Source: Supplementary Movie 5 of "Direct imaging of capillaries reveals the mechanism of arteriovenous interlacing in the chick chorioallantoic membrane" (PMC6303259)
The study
The authors grow normal chicken embryos without the shell in plastic cups and image the living chorioallantoic membrane (CAM), a thin extraembryonic membrane, to study how its arteries, veins and capillaries become arranged.

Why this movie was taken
It is a time-lapse of CAM development, untreated. There is no dye or fluorescent marker: green is a display colour. Each time point is computed from a short transmitted-light video of many frames, sorted for sharpness, aligned and combined, so bright means red blood cells passed there; vessels without flow do not appear. Whether this is the "minima" (lumen) or "average" (flow) version is not stated. Single panel, magnification 2.5X, no scale bar or clock. Stated length 60 hours, between day 6 and day 8; the frame interval is not given. The movie ends on a still with the authors' circle, arrowhead and labels; the arrowhead at top right points to an arteriole, and the circled area lies around an arteriole.

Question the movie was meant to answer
How do the capillary network and the larger vessels change in shape, width and position over this period?

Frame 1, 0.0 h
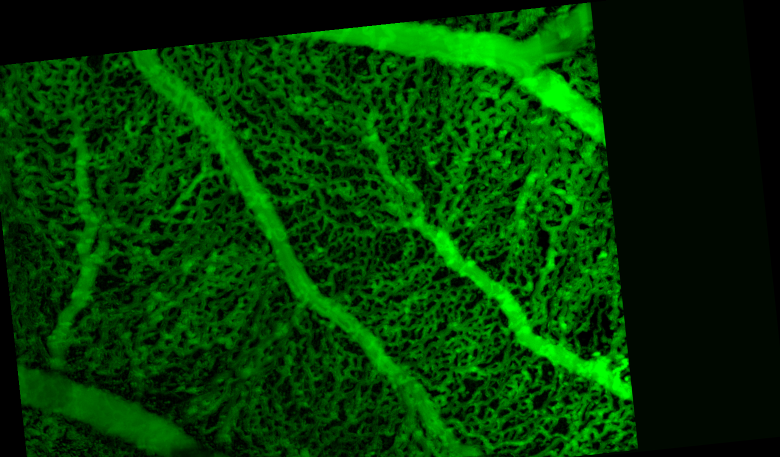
The chorioallantoic membrane is the chick embryo's breathing surface. Arteries bring oxygen-poor blood out from the embryo, a nearly flat capillary plexus under the chorionic epithelium exchanges gas with the air, and veins carry the oxygenated blood back. Moving red blood cells make the contrast here, so the movie shows perfused channels and would miss a vessel without flow. It asks how the plexus and its feeding and draining vessels reshape one another over about 60 hours.

At the start, around day 6, the plexus is already perfused and continuous, a dense mesh of short capillaries around small islands of tissue without flow. Large trunks cross two corners of the field, and several intermediate vessels run between them. At least two of these taper and dissolve into the mesh, so blood enters or leaves the capillaries there. In the close-up, short channels wider than their neighbours still connect sideways with the plexus; they are probably capillary paths enlarging into arterioles or venules, though one frame cannot show growth. In other work, higher flow and wall shear favour such widening, while pillars inserted into the lumen split capillaries. Flow direction is not visible, so I cannot yet say which vessels are arterial and which venous.

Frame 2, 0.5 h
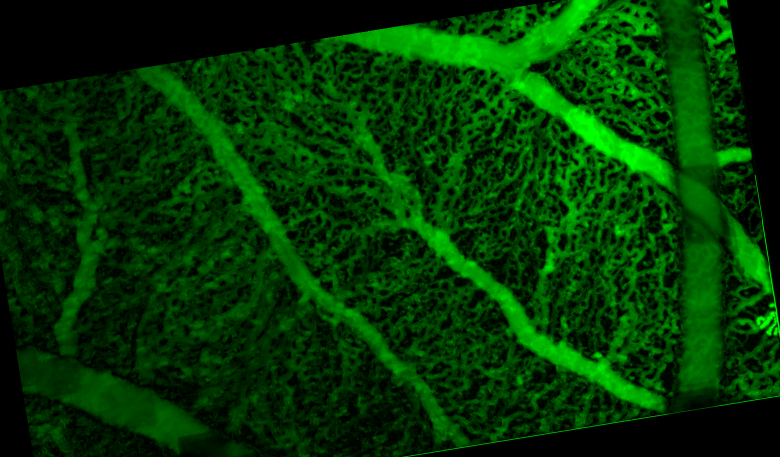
The plexus and its main vessels keep essentially the same layout over this half hour. The trunk fork, the long intermediate vessel and the two tapering vessels remain in place, and the tapering ends still dissolve into capillaries. That suggests reshaping is slower than this interval. The mesh channels and some vessels look slimmer and crisper, but sharper focus could explain that, so I would not call it constriction.

The newly visible area, where the field shifted, is existing tissue rather than growth. It shows a broad trunk crossing the diagonal trunk, with both outlines traceable through the overlap. The two therefore run at different depths, probably as an artery and a vein, which could let supply and drainage interlace without a direct shunt. A smaller vessel meets the broad trunk's flank, but whether it joins or passes across is unclear. The broad trunk's weaker signal does not mean slow flow, since depth and image computation affect it too.

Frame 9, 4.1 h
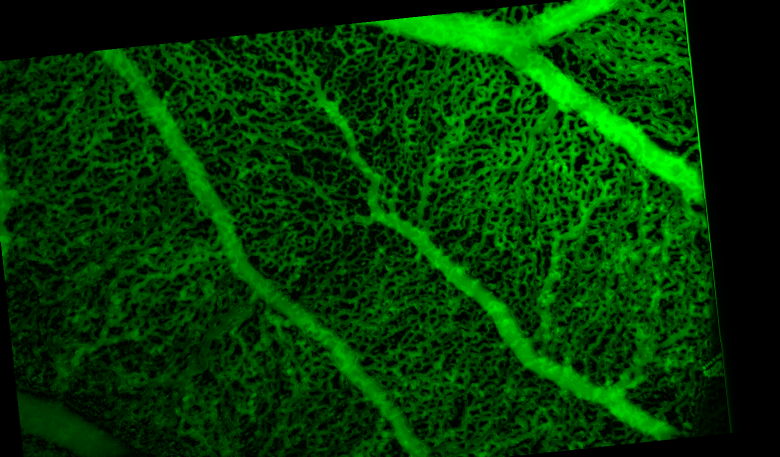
The membrane is expanding while its capillary paths are being sorted into branches. The trunk fork and the bend of the central vessel move steadily apart, by roughly 15%, and the two long vessels also separate. The plexus between them stays dense, without obviously larger avascular islands, so capillaries are probably being added, by sprouting or pillar splitting, as the tissue grows or is stretched. I cannot see individual additions.

A smooth, fainter branch is forming on the trunk's flank. At about 2 to 3 h only long capillaries aligned toward the trunk lie there; by 4.1 h they include a tapering channel that joins the trunk and frays into the mesh. Aligned capillaries are probably enlarging into a branch, as in other CAM imaging where vessels coalesce from preferred capillary paths (PMC8669669).

The central vessel's ragged end resolves into a slender stem with fine branches, and on its flank toward the trunk a patchy channel becomes more continuous, though its signal fluctuates. Flow is probably concentrating in favoured paths, but sharper focus may contribute.

The broad crossing trunk and the small tapering vessel at the opposite side leave the field as the tissue shifts; neither has regressed.

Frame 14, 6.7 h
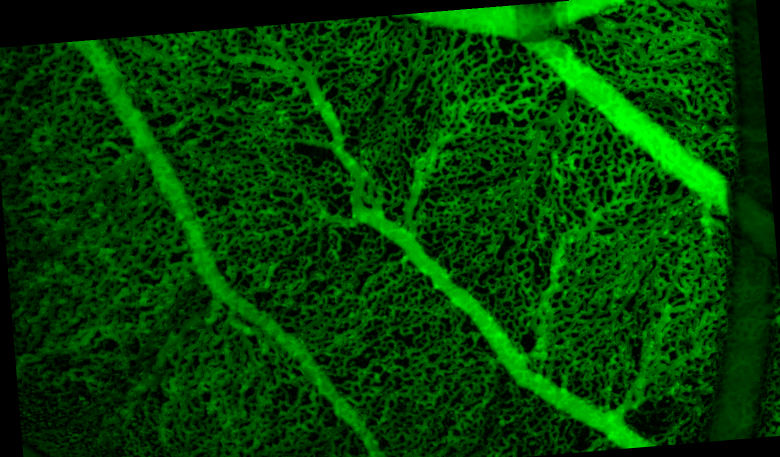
The central vessel is consolidating its connections to the plexus as the membrane keeps expanding. Its side branch nearest the bend, patchy earlier and still fluctuating, has become a broad, continuous channel reaching toward the trunk. This strengthens the idea that flow is being captured by a few widening capillary paths. At the bend itself, two parallel channels enclose a small island without flow; one may later dominate or the two may fuse, but neither has happened yet. The tissue widens by about another tenth, and the central vessel loses some of its waviness, probably because tissue growth stretches it.

The smooth, fainter branch on the trunk's flank persists and points into the territory between two branches of the central vessel. If trunk and central vessel are of opposite type, this would be early interlacing, but flow direction remains unknown. The trunk's abrupt end and the dark patch at its fork are probably image-processing edges, not lost flow.

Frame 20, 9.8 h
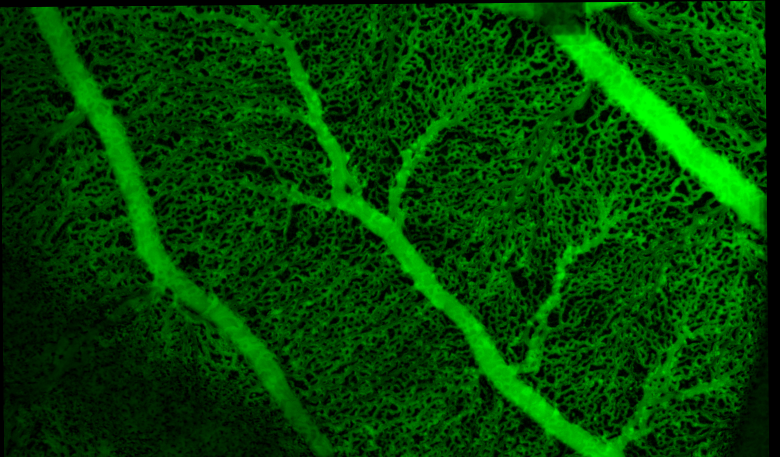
The central vessel's tree is settling from its stems outward while its outermost capillary routes remain changeable. Its side branch nearer the trunk now has a sturdier, continuous, beaded stem. Beyond it, capillary paths fan toward the trunk, and the most prominent path changes every half hour or so. Flow is probably stabilising the stem first, while many similar routes still share the flow at the tip. At the bend, the double channel now looks like one main channel with a small remnant beside it, either by fusion or by one path winning.

The smooth branch keeps its tapering root on the trunk's flank, as it has since 4.1 h, and is now a longer bundle of fine streaks pointing between two branches of the central vessel. Several neighbouring capillaries probably share its flow. Its persistence strengthens the case for interlacing, though vessel types remain unproven.

The membrane widens by about 14%, somewhat more in one direction than the other (roughly 17% against 11%), so expansion is mildly directional. The plexus stays dense, which fits continued capillary addition.

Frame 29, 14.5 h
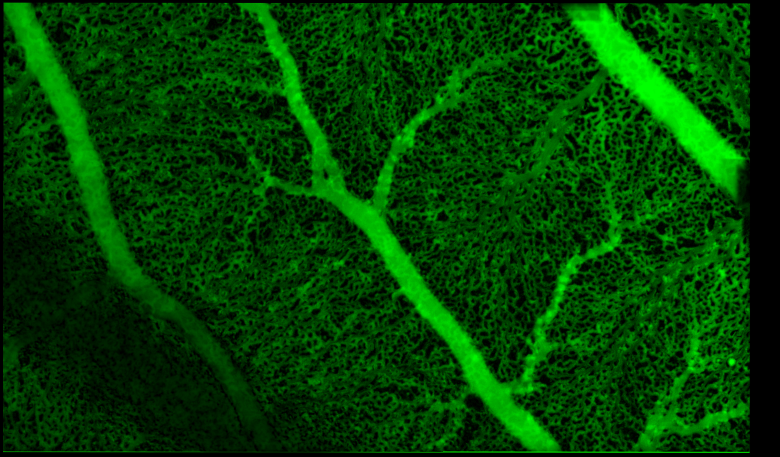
The central vessel's side branch is extending its stable stem by recruiting capillaries. At 9.8 h its outer part frayed into a fan running sideways toward the trunk. One path that turns more directly up toward the trunk's flank then becomes prominent by about 12.4 h and persists, while the old fan fades into ordinary mesh. Flow has probably settled on that route, with pruning not shown. The twig on the other side of the bend likewise resolves into a small fork.

A second smooth, fainter branch comes from the trunk's side into the gap between two of the central vessel's branches. Like the first, it lies between branches of the opposing tree, as interlacing predicts, though vessel types remain unproven.

Beside the trunk, the mesh becomes finer, and a large avascular island shrinks and disappears, which fits pillar splitting or sprouting, though focus may contribute. Expansion continues along the central vessel. The small island at its bend is visible again, so my reading of a resolved double channel was premature.

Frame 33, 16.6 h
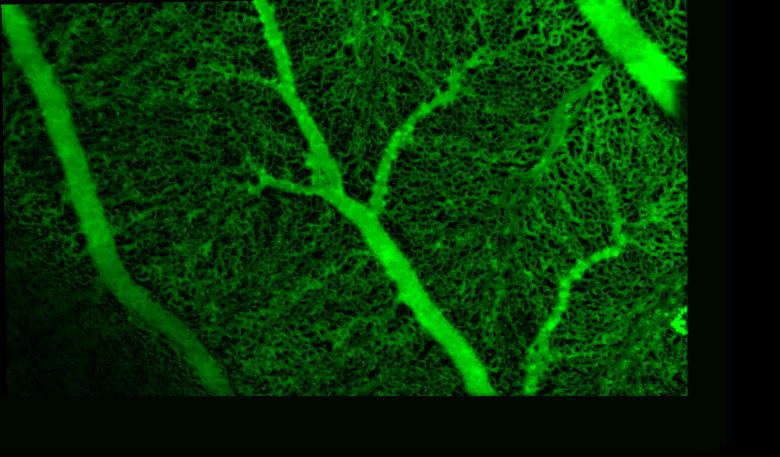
The smooth branch from the trunk is becoming a defined stem, which is the main change over these two hours. At 14.5 h it spread out as a broad, diffuse band. From about 15.5 h it has a tapering root and a partly split shaft reaching further into the gap between two branches of the central vessel, where it breaks into fine capillaries. Flow is probably gathering into a few neighbouring channels that have not fully merged, although sharper focus exaggerates the change.

The facing side branch keeps its thick stem, but its outermost route now curves toward the smooth branch instead of running straight to the trunk's flank. This refines my 14.5 h reading that flow had settled there: the stem is stable, while the tip is still choosing. Between the two, capillaries look elongated toward the trunk, as expected if they carry flow between opposing trees.

Higher on the central vessel, a faint lateral path becomes a distinct twig, while one prong of the twig near the bend fades into mesh. Expansion is only slight.

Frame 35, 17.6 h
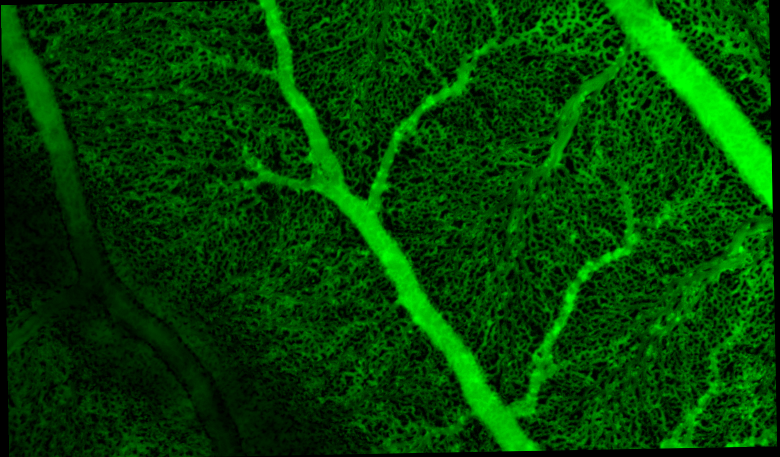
Over this hour the vessels keep their layout, and the wider view strengthens the case for interlacing rather than showing new growth. The lower side branch meets the central vessel at its base, supporting its place in that tree. Beyond it, another smooth branch, probably the one noted at 14.5 h, comes from the trunk's side and breaks into capillaries before a further beaded vessel. That farthest beaded vessel was seen joining the central vessel downstream at 6.7 to 9.8 h, so it belongs to the same tree. Smooth and beaded branches thus alternate across the plexus, as expected if blood passes between opposing trees through capillaries. Which tree is arterial remains unproven.

The lower side branch's tip still divides into an upward path and a patchier path toward the trunk, so flow has not settled on one route. The first smooth branch keeps its stem, although its internal streaks vary, so I would not claim fusion.

The vessel on the central vessel's other side dims and gains dark margins while nearby capillaries become clearer. Focus or image computation probably explains this better than lost flow.

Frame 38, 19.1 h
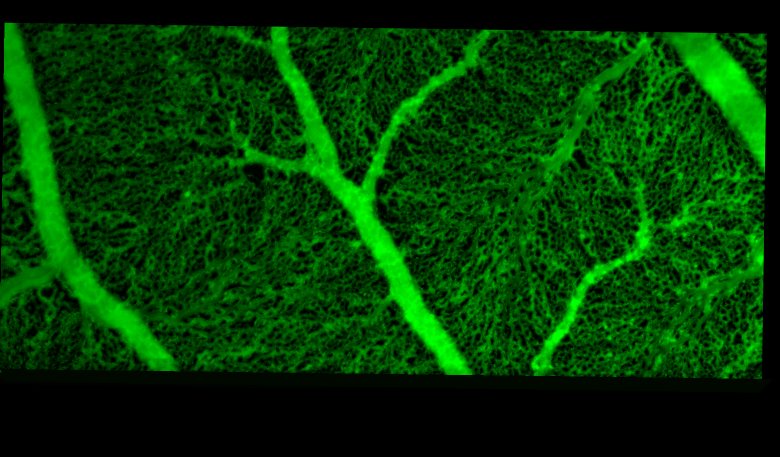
The plexus keeps its architecture over these 90 minutes while the membrane expands modestly. The outer vessel's bend, the central fork and the lower side branch's elbow separate by roughly 7%, mostly late in the interval, and the mesh between them stays dense.

The outer vessel, opposite the trunk across the central vessel, regains a strong, continuous signal with its course unchanged, supporting my earlier view that its dimming did not mean lost flow. Its smooth outer branch, faintly present before, now joins it clearly, so this branch is probably not new. Short tapering roots also leave its flanks and break into capillaries; between it and the central vessel, many capillaries run obliquely across the gap. They probably exchange blood between the two vessels, which would make the outer vessel the same type as the trunk, though flow direction remains unseen.

The lower side branch still splits at its elbow; its path toward the trunk persists beside the upward one, so neither has won. The first smooth branch remains streaked rather than fused.

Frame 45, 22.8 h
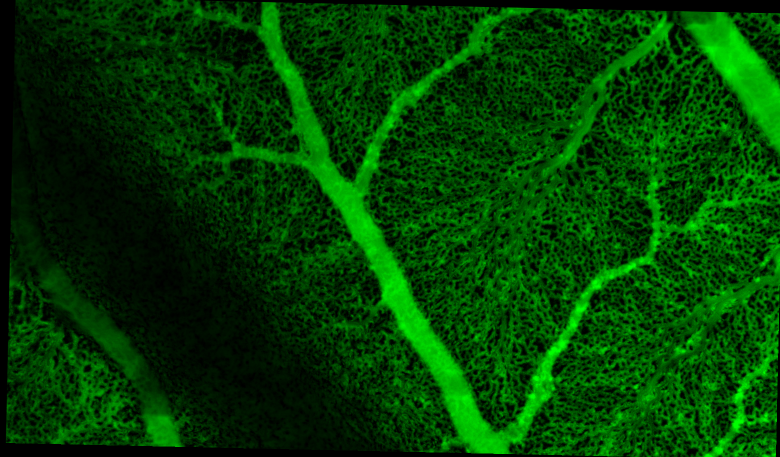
The lower side branch is now feeding or draining the plexus through two established routes rather than settling on one. Its path toward the trunk, patchy at 19.1 h, becomes a more continuous twig from about 21.7 h and reaches further into the mesh, while the upward path persists. The twig's link at the elbow is still thin, so flow is probably still recruiting capillaries there. Near the branch's base, a knot of small loops around tiny islands persists in a wide stem; these may be remnants of capillary paths that have not fully merged.

The facing smooth branch keeps its position but has clearer parallel channels, and the next one beyond the side branch looks similar. Incomplete fusion fits, though focus may contribute. The fork and elbow separate by about 8% while the mesh stays dense, so modest expansion continues.

The darkness spreading from the outer vessel comes and goes repeatedly while that vessel's course holds, so it probably reflects focus or image computation, not lost perfusion.

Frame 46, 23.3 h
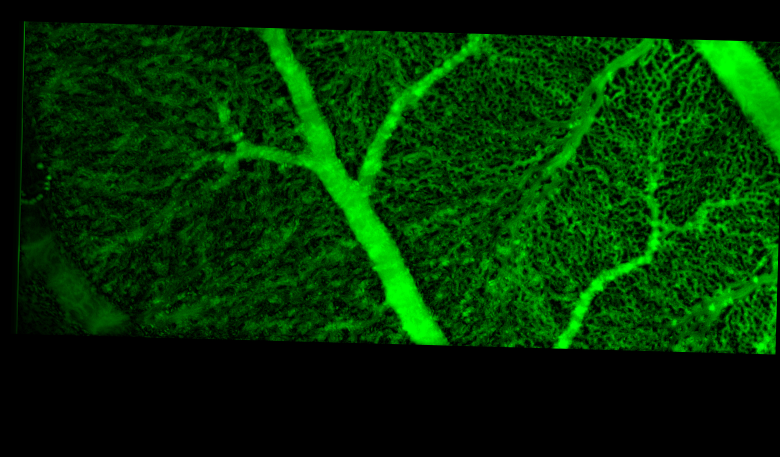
The vascular layout holds over this half hour, with no measurable expansion: the central fork and the lower side branch's elbow keep their spacing. The side branch still feeds or drains the plexus through both its upward and trunkward routes. The trunkward twig's link at the elbow remains thin, so flow has not visibly consolidated there.

Between the central and outer vessels, capillaries are detectable again throughout most of the area that was dark at 22.8 h, many running obliquely across the gap. A bed this extensive could hardly be rebuilt so quickly, which supports my view that the plexus persisted, although a brief drop in flow cannot be ruled out. The outer vessel itself is now fainter, but its course is unchanged.

Around the first smooth branch's tip, the capillaries look coarser and partly merged. Nearby capillaries and the opposite side of the plexus blur as well, so focus or imperfect alignment explains this better than fusion. The knot near the side branch's base lies outside the view, so its fate is unknown.

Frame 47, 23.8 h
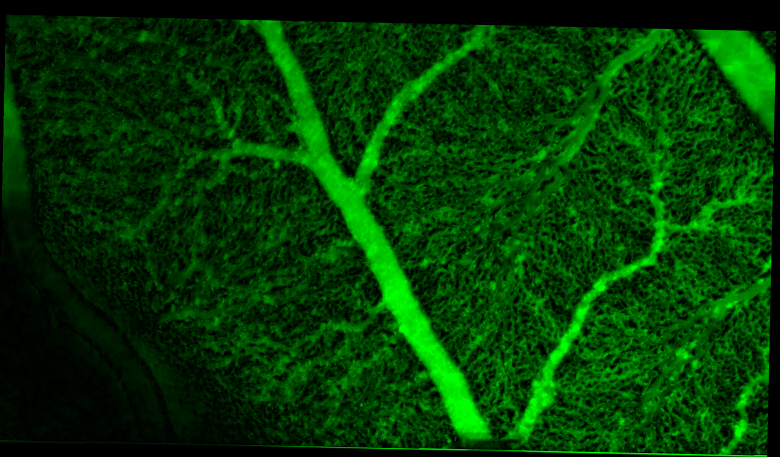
The plexus keeps its layout over this half hour. Around the first smooth branch's tip, the coarse, merged-looking patches resolve into fine, separate capillaries, confirming that they were not fusion. These capillaries fan into the wedge between the central vessel and its lower side branch, many lying parallel, as expected if blood crosses from the smooth branch to the surrounding tree. Flow direction is still unseen.

The knot near the side branch's base is back in view and persists as a local widening with a few tiny islands, so its capillary paths have not fully merged. The fork and elbow are only about 4% further apart, which fits slow expansion but is close to measurement error.

On the central vessel's other flank, the outer twig shows finer terminal prongs and a longer lateral path, and a short tapering root appears below the fork. Both are probably existing routes in sharper focus. The outer vessel darkens again while nearby mesh stays perfused, as in earlier episodes, so I would not call this lost flow.

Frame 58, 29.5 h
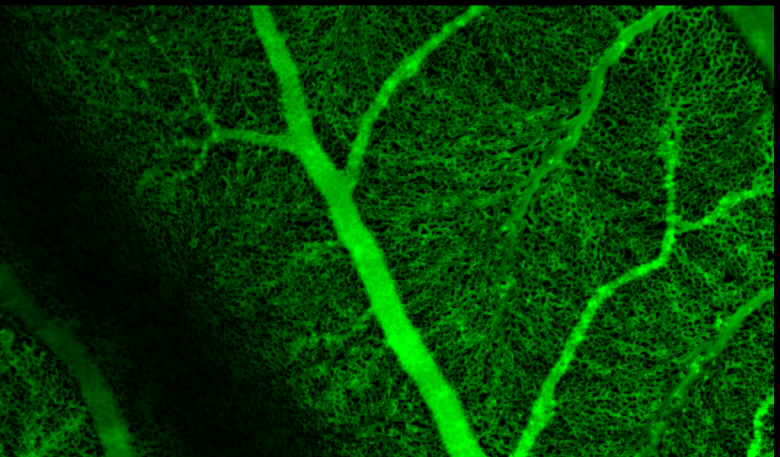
The smooth branch from the trunk is consolidating from a bundle of channels into a better-defined vessel. At 23.8 h it frayed into several streaks; it then becomes narrower and more continuous, most clearly in the last hour or two, with a traceable shaft reaching further into the wedge between the central vessel and its lower side branch. The surrounding mesh was already well resolved by about 26 h, so focus alone is a weaker explanation than before. Neighbouring channels are probably merging or losing flow to a favoured path, but some streaks remain. The smooth branch beyond the side branch is also becoming a more distinct stem.

The trunkward twig now joins the elbow through a sturdier link, while the upward route persists, so both are being retained. This interdigitation strengthens the case for interlacing. Fork and elbow separate by roughly 8%, with dense mesh between them.

The outer vessel and the plexus beyond it are clear again, while a dark band masks the intervening tissue, again arguing against regression.

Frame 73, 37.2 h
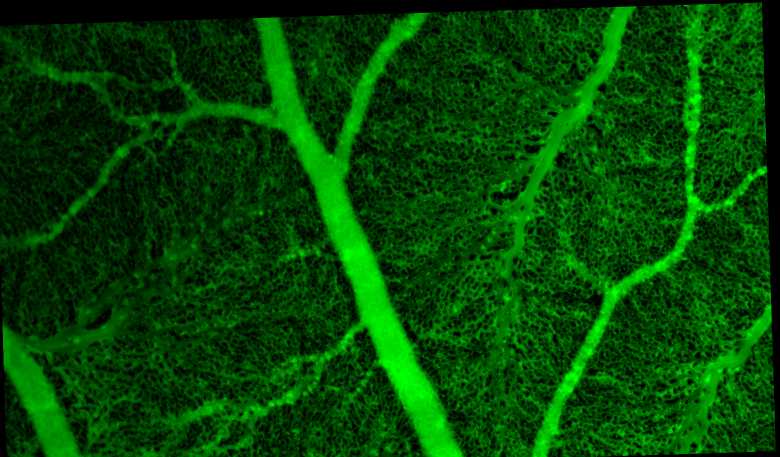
The central and outer vessels are now building interlocking trees across the gap between them, repeating the pattern on the trunk side. The central vessel's outer twig carries a continuous beaded prong, and below it a short tapering root lengthens into a branched, beaded route, clearest from about 33 h. This goes beyond the sharper focus I proposed at 23.8 h. Between these two, a smooth branch from the outer vessel gains a defined root and splits around a small island without flow, which persists to 37.2 h. It probably arises from widening capillary paths that have not fully merged; its onset was masked by the dark band.

The first smooth branch becomes a broader, more continuous shaft, still streaked near its tip. The central vessel itself widens by about 15%, so trunks are enlarging along with the branches they serve. The lower side branch's upward route extends into a long, ragged, beaded vessel while its trunkward twig thins by about a third, so flow may be shifting upward, though both persist. At the bend below the elbow, a faint new twig appears by about 32 to 34 h. Fork and elbow separate by roughly 8%, with dense mesh maintained.

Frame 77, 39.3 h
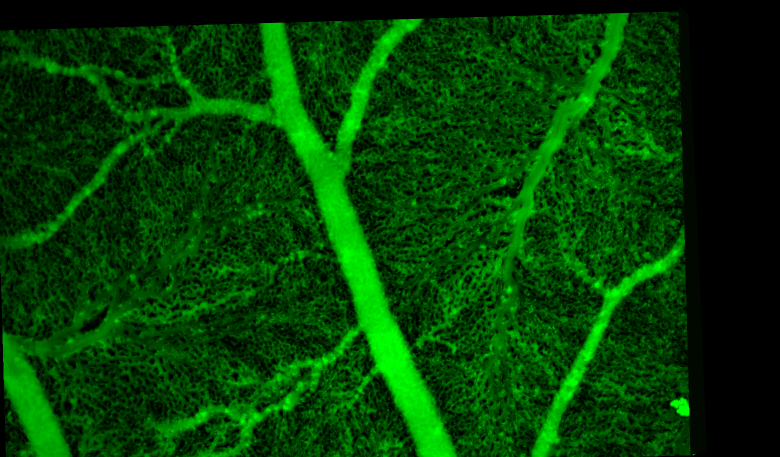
The central vessel and the side branch are adding small twigs around the tip of the first smooth branch, so the interlocking pattern is being filled in at a finer scale. On the central vessel's flank facing that tip, a trace visible since 37.2 h resolves by 39.3 h into a short, forked, beaded twig. At the bend below the side branch's elbow, the faint twig persists and is now a clearer row of beads arching into the mesh. Both are probably capillary paths capturing more flow, but their signal fluctuates and is strongest only at the end, so I would call them candidate branches, not established ones.

Across the central vessel, its short middle twig can be followed further toward the outer vessel, alongside the smooth branch, whose two limbs still enclose the island without flow. Those limbs have therefore not merged.

The tissue widens by only about 2% over these two hours, so expansion continues slowly. The elbow and the next smooth branch leave the view without regressing.

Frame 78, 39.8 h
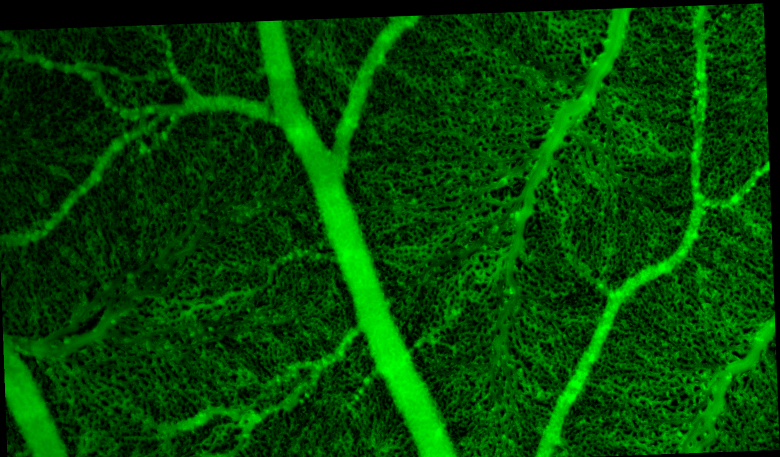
The vessels hold their layout over this half hour, with only about 1% expansion. The elbow and the next smooth branch are back in view, so their earlier absence was not regression. The side branch still feeds or drains the plexus through both routes. Its upward route is a long, continuous channel, while its trunkward twig remains connected but thinner and beaded. This fits flow favouring the upward route without pruning the other, although width alone does not measure flow.

Beyond the side branch, the next smooth branch is a solid stem that frays into capillaries, so the alternation of smooth and beaded vessels continues.

The candidate twigs are still unsettled. The one at the bend can be followed further as an arc toward the first smooth branch, but it is no brighter at its root; the forked twig on the central vessel keeps its stem while its lower prong fades into mesh. Flow has probably not yet stabilised either path.

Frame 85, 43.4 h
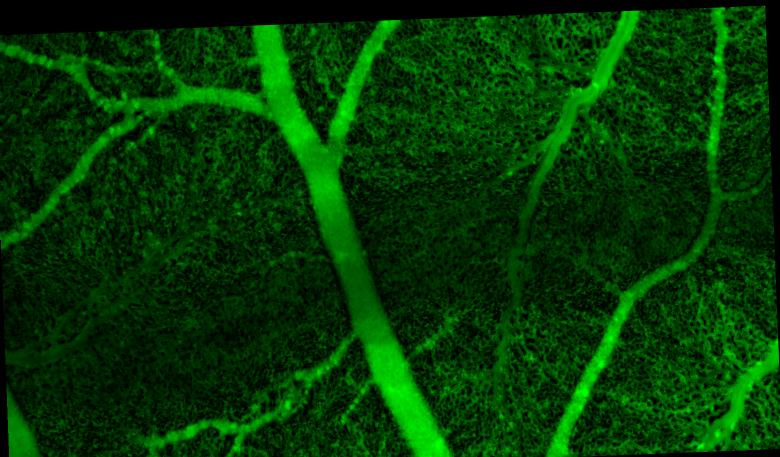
The capillary path at the side branch's bend is becoming an established twig. It was a broken arc at 39.8 h; by 42.4 to 42.9 h its root is stronger and beaded, joined to the bend, and a second prong runs upward beside the first. Flow has probably begun to favour this route, drawing blood from or delivering it to the plexus around the first smooth branch. At 43.4 h a dark band hides all but a short stub, so persistence is untested.

The first smooth branch becomes a slimmer, more even shaft with a small kink where it had looked broadened, and stays traceable even through the band. This fits neighbouring channels merging, losing flow to one path, or being squeezed between the capillary territories on either side; the frames do not separate these. On the central vessel's opposite flank, the lower beaded route also looks more continuous.

The membrane widens by about 6%, so slow expansion continues. The band dims the central vessel midway while both ends stay bright, arguing for image computation or focus rather than lost flow.

